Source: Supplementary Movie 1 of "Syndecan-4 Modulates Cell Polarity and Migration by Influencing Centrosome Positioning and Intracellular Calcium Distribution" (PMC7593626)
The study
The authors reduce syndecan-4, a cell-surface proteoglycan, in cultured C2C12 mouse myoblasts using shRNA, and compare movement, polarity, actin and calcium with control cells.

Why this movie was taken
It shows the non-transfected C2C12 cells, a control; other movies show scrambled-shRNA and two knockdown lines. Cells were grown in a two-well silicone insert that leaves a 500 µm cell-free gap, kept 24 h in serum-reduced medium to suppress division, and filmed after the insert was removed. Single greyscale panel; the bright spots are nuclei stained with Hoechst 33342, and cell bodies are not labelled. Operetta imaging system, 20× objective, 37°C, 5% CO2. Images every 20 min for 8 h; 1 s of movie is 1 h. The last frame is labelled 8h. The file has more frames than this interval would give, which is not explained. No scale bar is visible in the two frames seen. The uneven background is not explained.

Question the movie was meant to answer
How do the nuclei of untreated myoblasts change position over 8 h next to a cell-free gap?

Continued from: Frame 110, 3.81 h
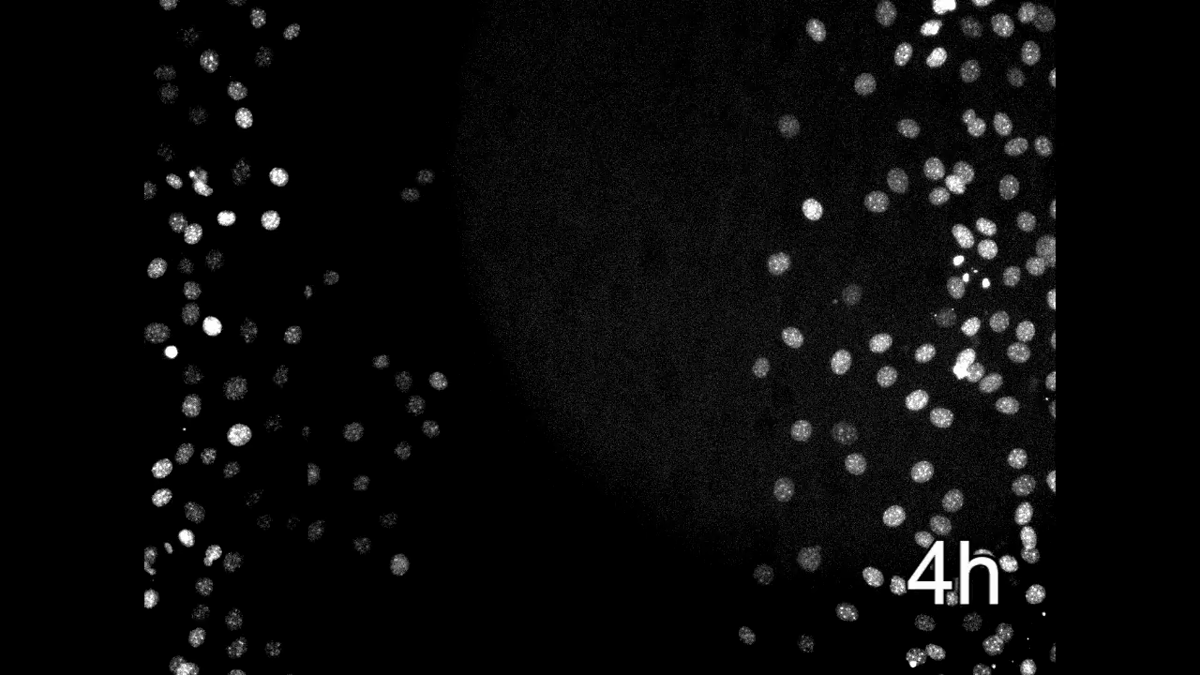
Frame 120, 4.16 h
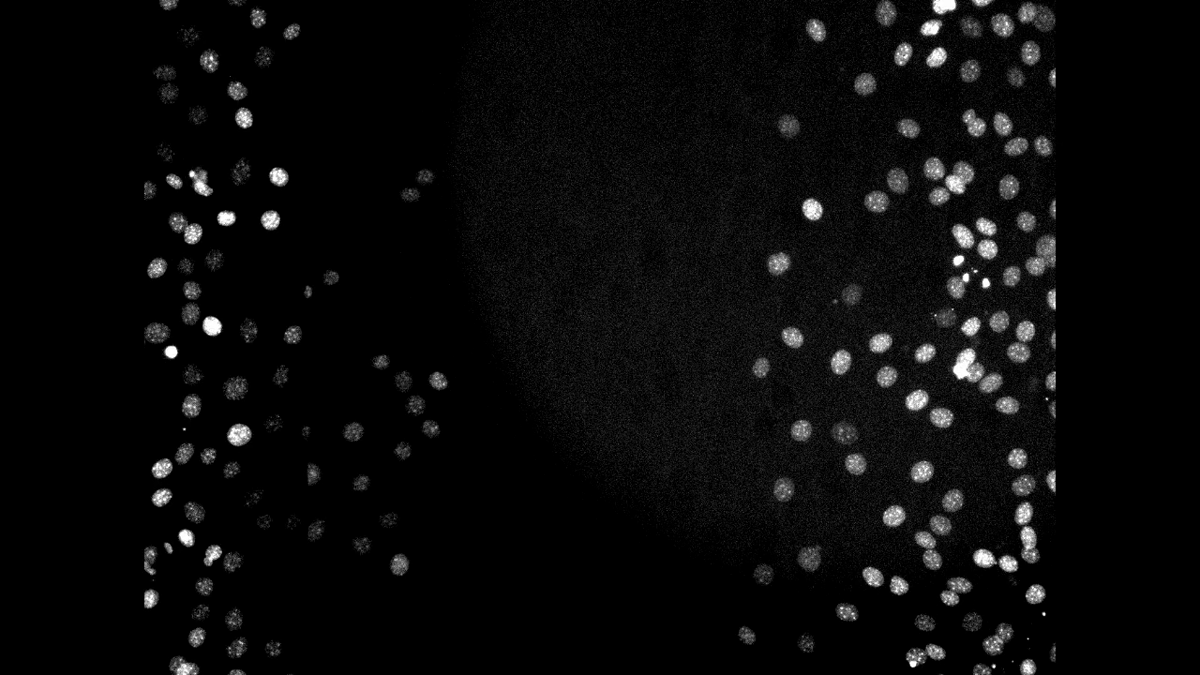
The myoblasts show no visible change over this interval: nuclei on both fronts keep their positions, orientations and chromocentre patterns. This is most likely the same exposure held while the "4h" caption fades, so it is not evidence that migration paused. The nuclei uncovered beneath the caption were already there and are neither arrivals nor daughters. The rounded apoptotic-looking beads and the angular bright mass are also unchanged, but a held image cannot show whether either is stable.

At this halfway point, the foremost nuclei of the two fronts are still separated by about fifteen nuclear lengths at their closest. The cells ahead of the sheets are mostly spaced singly or in small groups, in keeping with individual migration. The opposing leaders' nuclei are far apart, so contact between the fronts is unlikely to be steering them yet, although long, unlabelled protrusions could reach beyond the nuclei.

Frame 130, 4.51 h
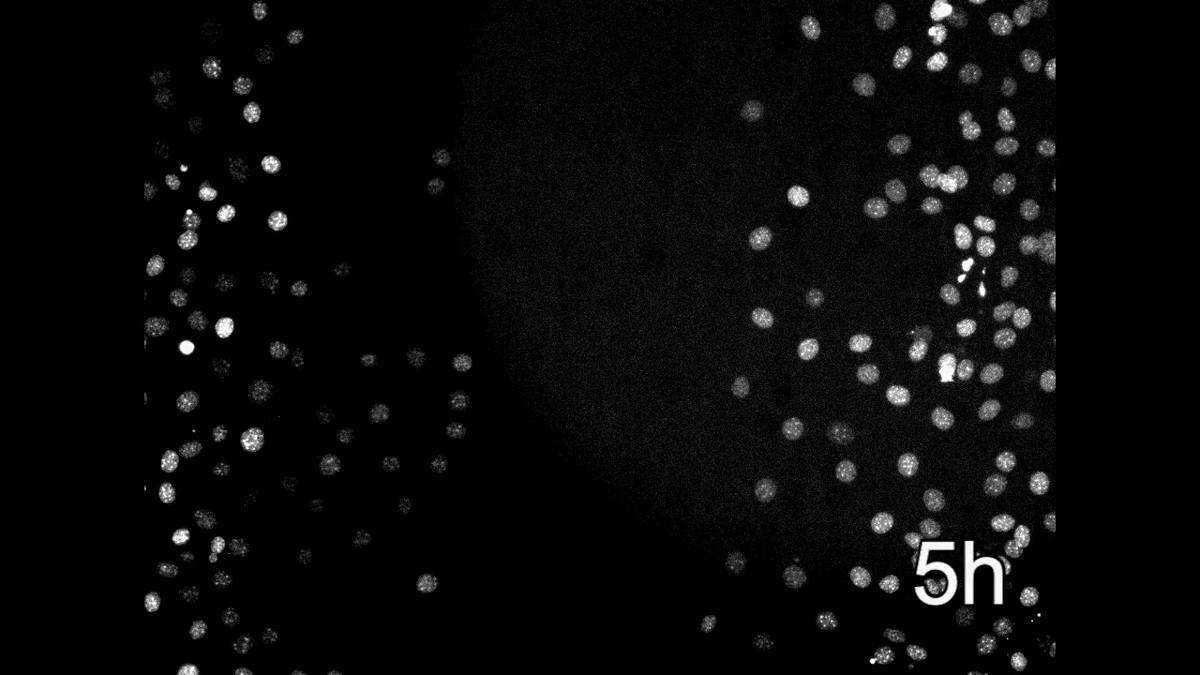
The myoblasts resume closing the gap from both sides, in two new exposures separated by a hold, so the stillness before was not a pause. The closest opposing nuclei are now about thirteen nuclear lengths apart instead of fifteen. On one front many leaders gain one to two lengths while others nearby barely move; one heads forward but mainly along the edge. A formerly lagging bright edge nucleus also advances, so its slowness was temporary, perhaps because its cell has regained a leading protrusion.

On the opposite front, one follower covers about two lengths and joins the leaders in a loose line, while a nucleus behind them slips slightly back. Polarity toward free space therefore biases these cells without locking them into one direction.

The apoptotic-looking beads have been drawn into teardrops and rearranged, suggesting soft chromatin debris pulled by neighbouring cells or reshaped after uptake. The angular bright mass keeps its brightness while shifting with the cells around it, and shows no daughter separation. I see no clear new division.

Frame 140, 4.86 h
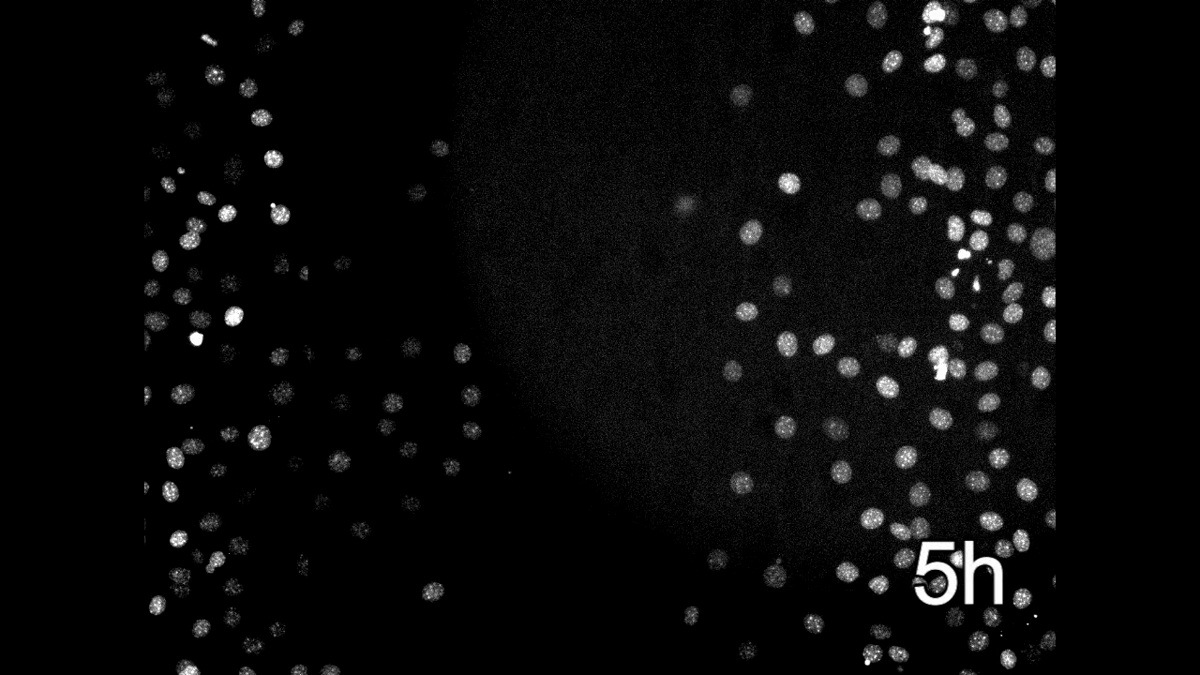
The myoblasts keep closing the gap in one new exposure after a hold, and the closest opposing nuclei are now about twelve nuclear lengths apart. On one front, three followers each cover roughly one and a half lengths while most leaders gain less than one, so advance is again not confined to the edge. On the opposite front, a close pair at the edge splits: one nucleus falls back almost a length, perhaps because its cell lost its leading protrusion, which is unlabelled.

In the rear there, a short bright bar appears near where a very dim nucleus lay, probably chromosomes condensed for mitosis, though a dying nucleus is possible until daughters separate.

The angular bright mass now resolves into a speckled, intact nucleus and a compact bright body. Overlap therefore explained part of it, and the compact piece is probably pyknotic.

The faint, blurred body newly present in the gap has no nearby predecessor, so it is likely a loose cell floating out of focus, not a migrating leader.

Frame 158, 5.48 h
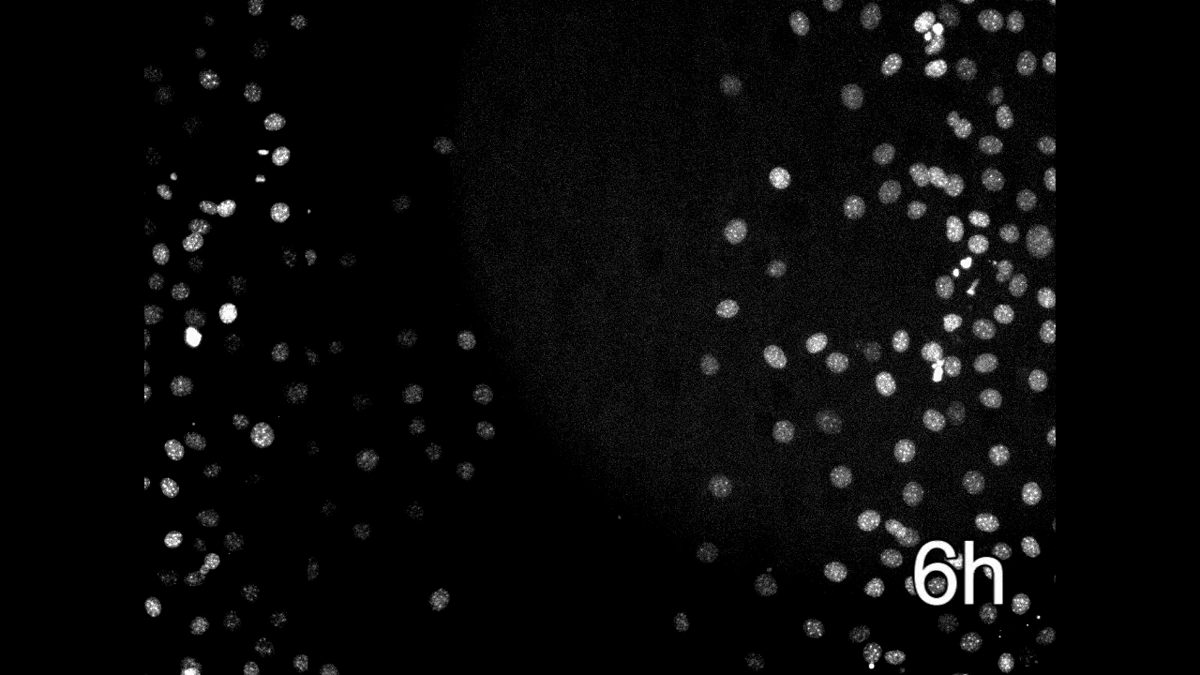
The myoblasts keep closing the gap in one new exposure, and the closest opposing nuclei are now about ten nuclear lengths apart instead of twelve. On one front a loose group of leaders and followers advances together, with followers gaining about one length or more, so the gain is shared through several rows. On the other, several leaders gain most of a length while close neighbours shift less or mainly along the edge. One dim leader on the first front falls back, again showing that direction is biased, not fixed.

Division looks better supported. The short bright bar in the rear is gone, and two small, dim nuclei now flank its position, most likely daughters. Nearby, two short, nearly parallel bright bars appear close to where a large dim nucleus lay, probably separating chromosome sets in anaphase or telophase. Serum reduction therefore still lets some cells divide, adding nuclei behind the edge.

The blurred body in the gap has vanished, as expected of a floating cell. The apoptotic-looking debris only rearranges.

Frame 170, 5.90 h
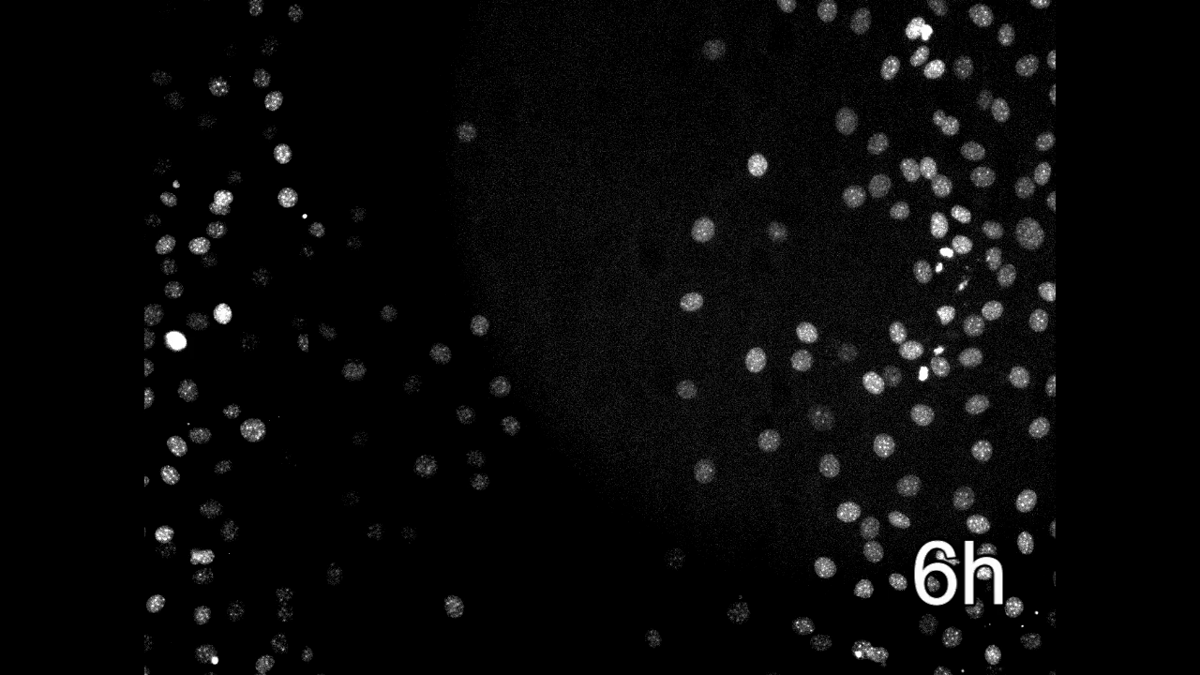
The myoblasts keep closing the gap in two new exposures separated by a hold, leaving the closest opposing nuclei about eight nuclear lengths apart instead of ten. On one front a follower covers about two and a half lengths toward the gap, while its leaders gain about one or less. On the other, rows well behind the edge also shift forward, but part of this is probably stage drift, because the opposite rear shifts slightly the same way in the second exposure. Any real advance deep in the sheet is therefore modest; cells ahead may be freeing space, or weak contacts may be pulling followers along, and neither can be seen. One nucleus near that edge instead moves sideways along it, so steering remains individual.

The two parallel bright bars are gone and small, dim nuclei lie farther apart near their site, probably decondensing daughters, which strengthens the case for division. On the opposite front, the suspected pyknotic body first shows a ragged offshoot, then a separate small bead between intact nuclei. Its unequal pieces favour apoptotic fragmentation over mitosis.

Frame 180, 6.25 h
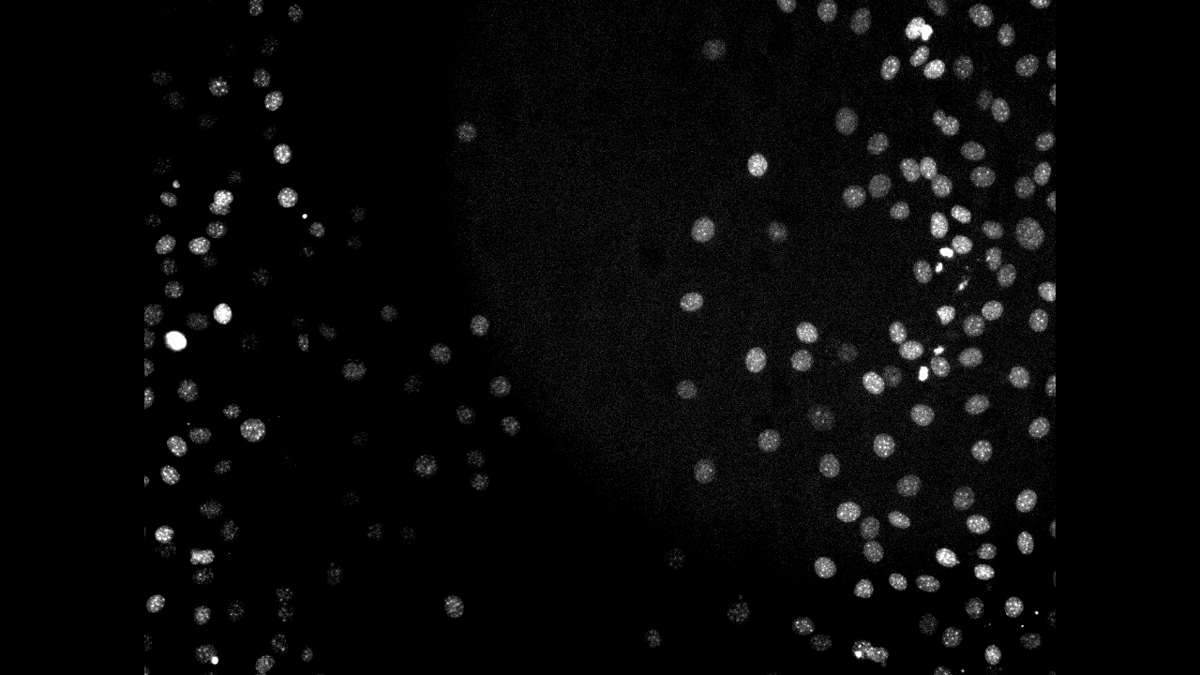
The myoblasts show no visible change over this interval: nuclei on both fronts keep their positions, orientations and chromocentre patterns while the "6h" caption fades. This is most likely a held exposure, as at the earlier captions, so it does not show that migration paused. The nuclei uncovered beneath the caption were already there. One is bright with a small pointed projection, perhaps a nuclear bleb or an adjoining fragment, which a single exposure cannot settle.

The closest opposing nuclei remain about eight nuclear lengths apart. Both populations are sparsest at their leading edges and denser behind, so the myoblasts have so far entered the space mainly by spreading out as single cells and loose groups, not as a compact sheet. Unlabelled protrusions could already reach well ahead of these nuclei, so whether opposing cells have touched is unknown. The unchanged apoptotic-looking fragments and probable daughter nuclei add no evidence about death or division.

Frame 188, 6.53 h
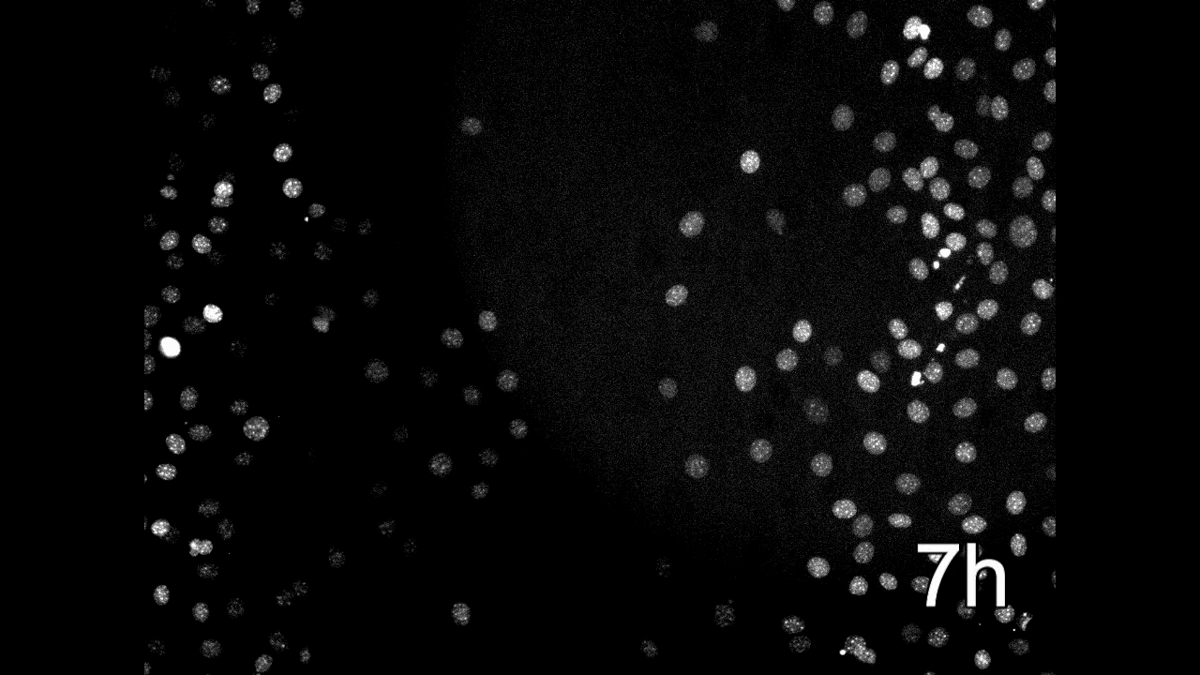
The myoblasts keep closing the gap in one new exposure followed by a hold, leaving the closest opposing nuclei about seven nuclear lengths apart instead of eight. On one front a follower gains about one length and several neighbours around half to two-thirds, while another dim follower appears to fall back. Opposite, two leaders advance most of a length, but two others travel largely along the edge. Free space therefore still biases these cells without dictating each path.

One dim leader's nucleus changes from round to a teardrop whose tail points partly back toward its own sheet, while shifting mostly along the edge. Actomyosin or a neighbour may be deforming it, although early damage or overlap is possible.

The pyknotic body has a small offshoot again and its separate bead stays unequal, in keeping with apoptosis. Far behind that front, a ragged bright body appears where only specks and dim nuclei lay; it may be condensing or fragmenting chromatin, and one exposure cannot decide.

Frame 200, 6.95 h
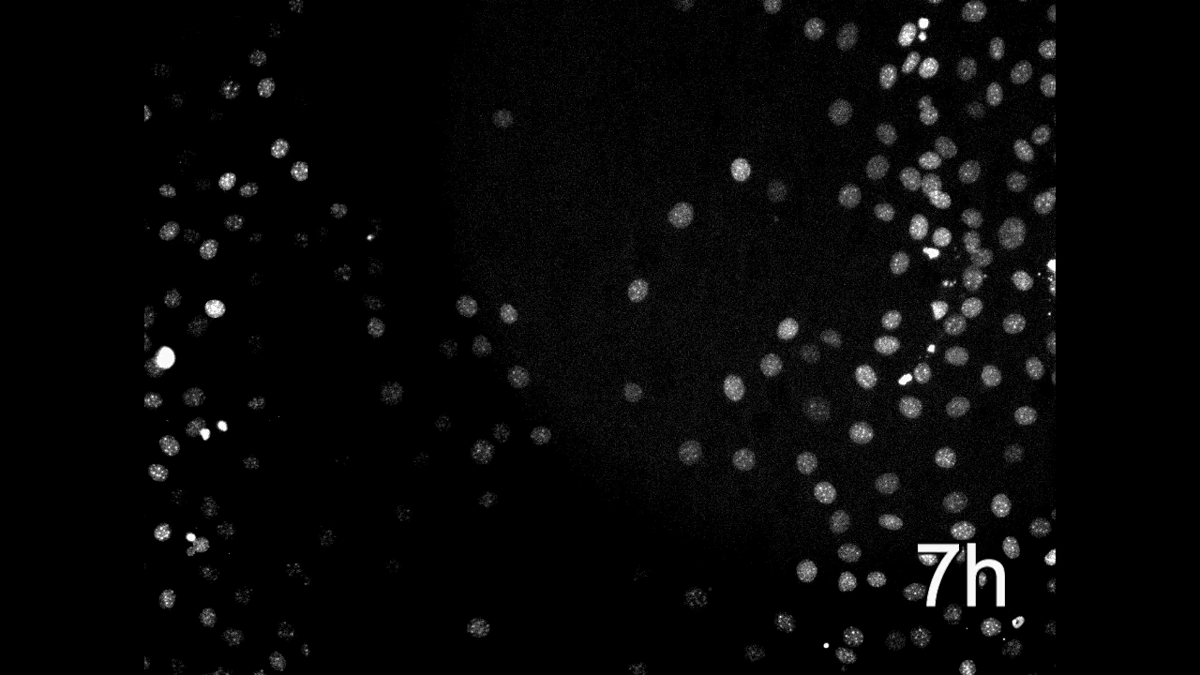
The myoblasts keep closing the gap over two new exposures, leaving the closest opposing nuclei about four to five nuclear lengths apart instead of seven. On the denser front, two leaders gain about one and a half lengths while rear cells gain less. Most of that comes in the second exposure, when the rear of both sheets shifts the same way, so part is drift. Opposite, a few followers cover nearly two lengths and leaders about one, so followers are filling in behind a loose edge. Opposing protrusions could now be close to touching, but they are unlabelled.

The teardrop nucleus is round again and trailed by a faint speck, so the earlier tail was probably temporary deformation, a shed bleb or nearby debris rather than early death.

Behind the sparser front, an unusually large nucleus is replaced by two compact bright bodies of similar size, whose combined Hoechst signal roughly equals its own. These are most likely separating chromosome sets from a cell that had replicated its DNA. Farther back, a small, round, uniformly bright body appears beside an intact nucleus, perhaps pyknotic. On the denser front, a compact body beside an intact nucleus splits into small round beads, favouring apoptosis. The ragged rear body becomes a small persistent ring, either apoptotic chromatin condensed at the nuclear rim or mitotic chromosomes seen end-on.

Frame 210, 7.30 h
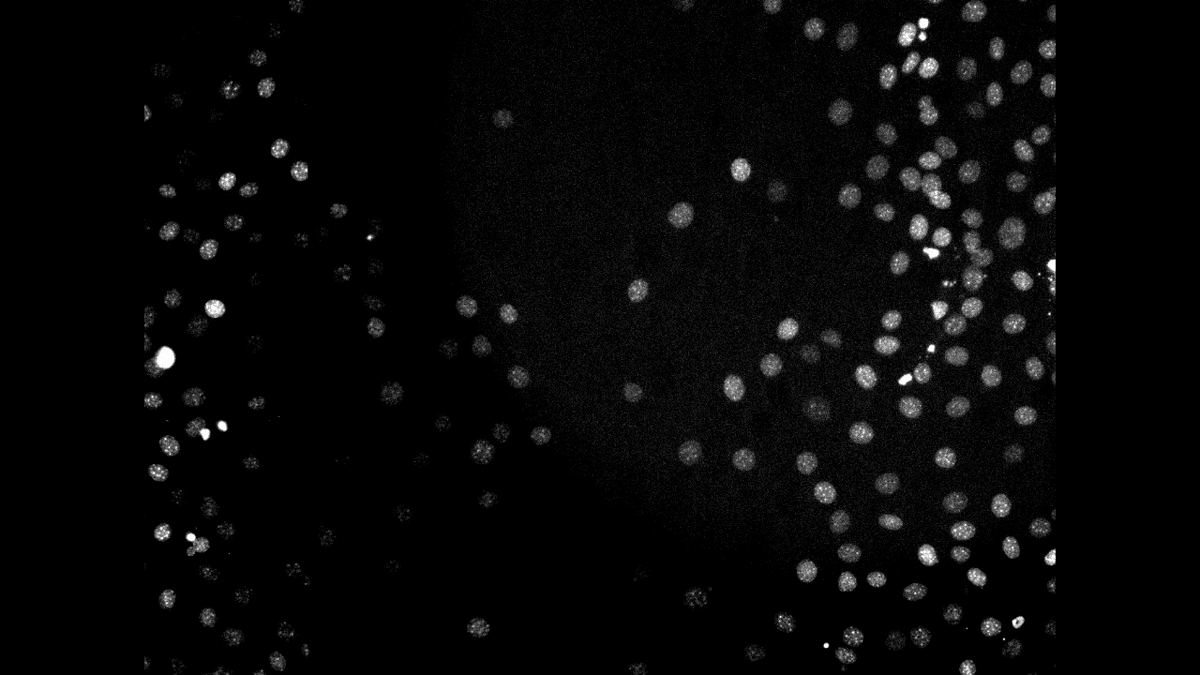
The myoblasts show no visible change over this interval: nuclei on both fronts keep their positions, orientations and chromocentre patterns while the "7h" caption fades. As at earlier captions, this is most likely a held exposure, so it does not show that migration paused. The intact nuclei uncovered beneath the caption were already there and are neither arrivals nor daughters.

The still view shows how unevenly the gap has closed. The closest opposing nuclei remain about four to five nuclear lengths apart, but elsewhere along the gap the separation still ranges from about seven to about fifteen. A few far-ahead cells therefore set the minimum distance, as expected of individually steering myoblasts rather than a coherent sheet. These leaders have speckled interphase nuclei, so migration, not division at the edge, probably put them there. The bright ring and apoptotic-looking beads are unchanged, leaving the ring's identity unresolved.

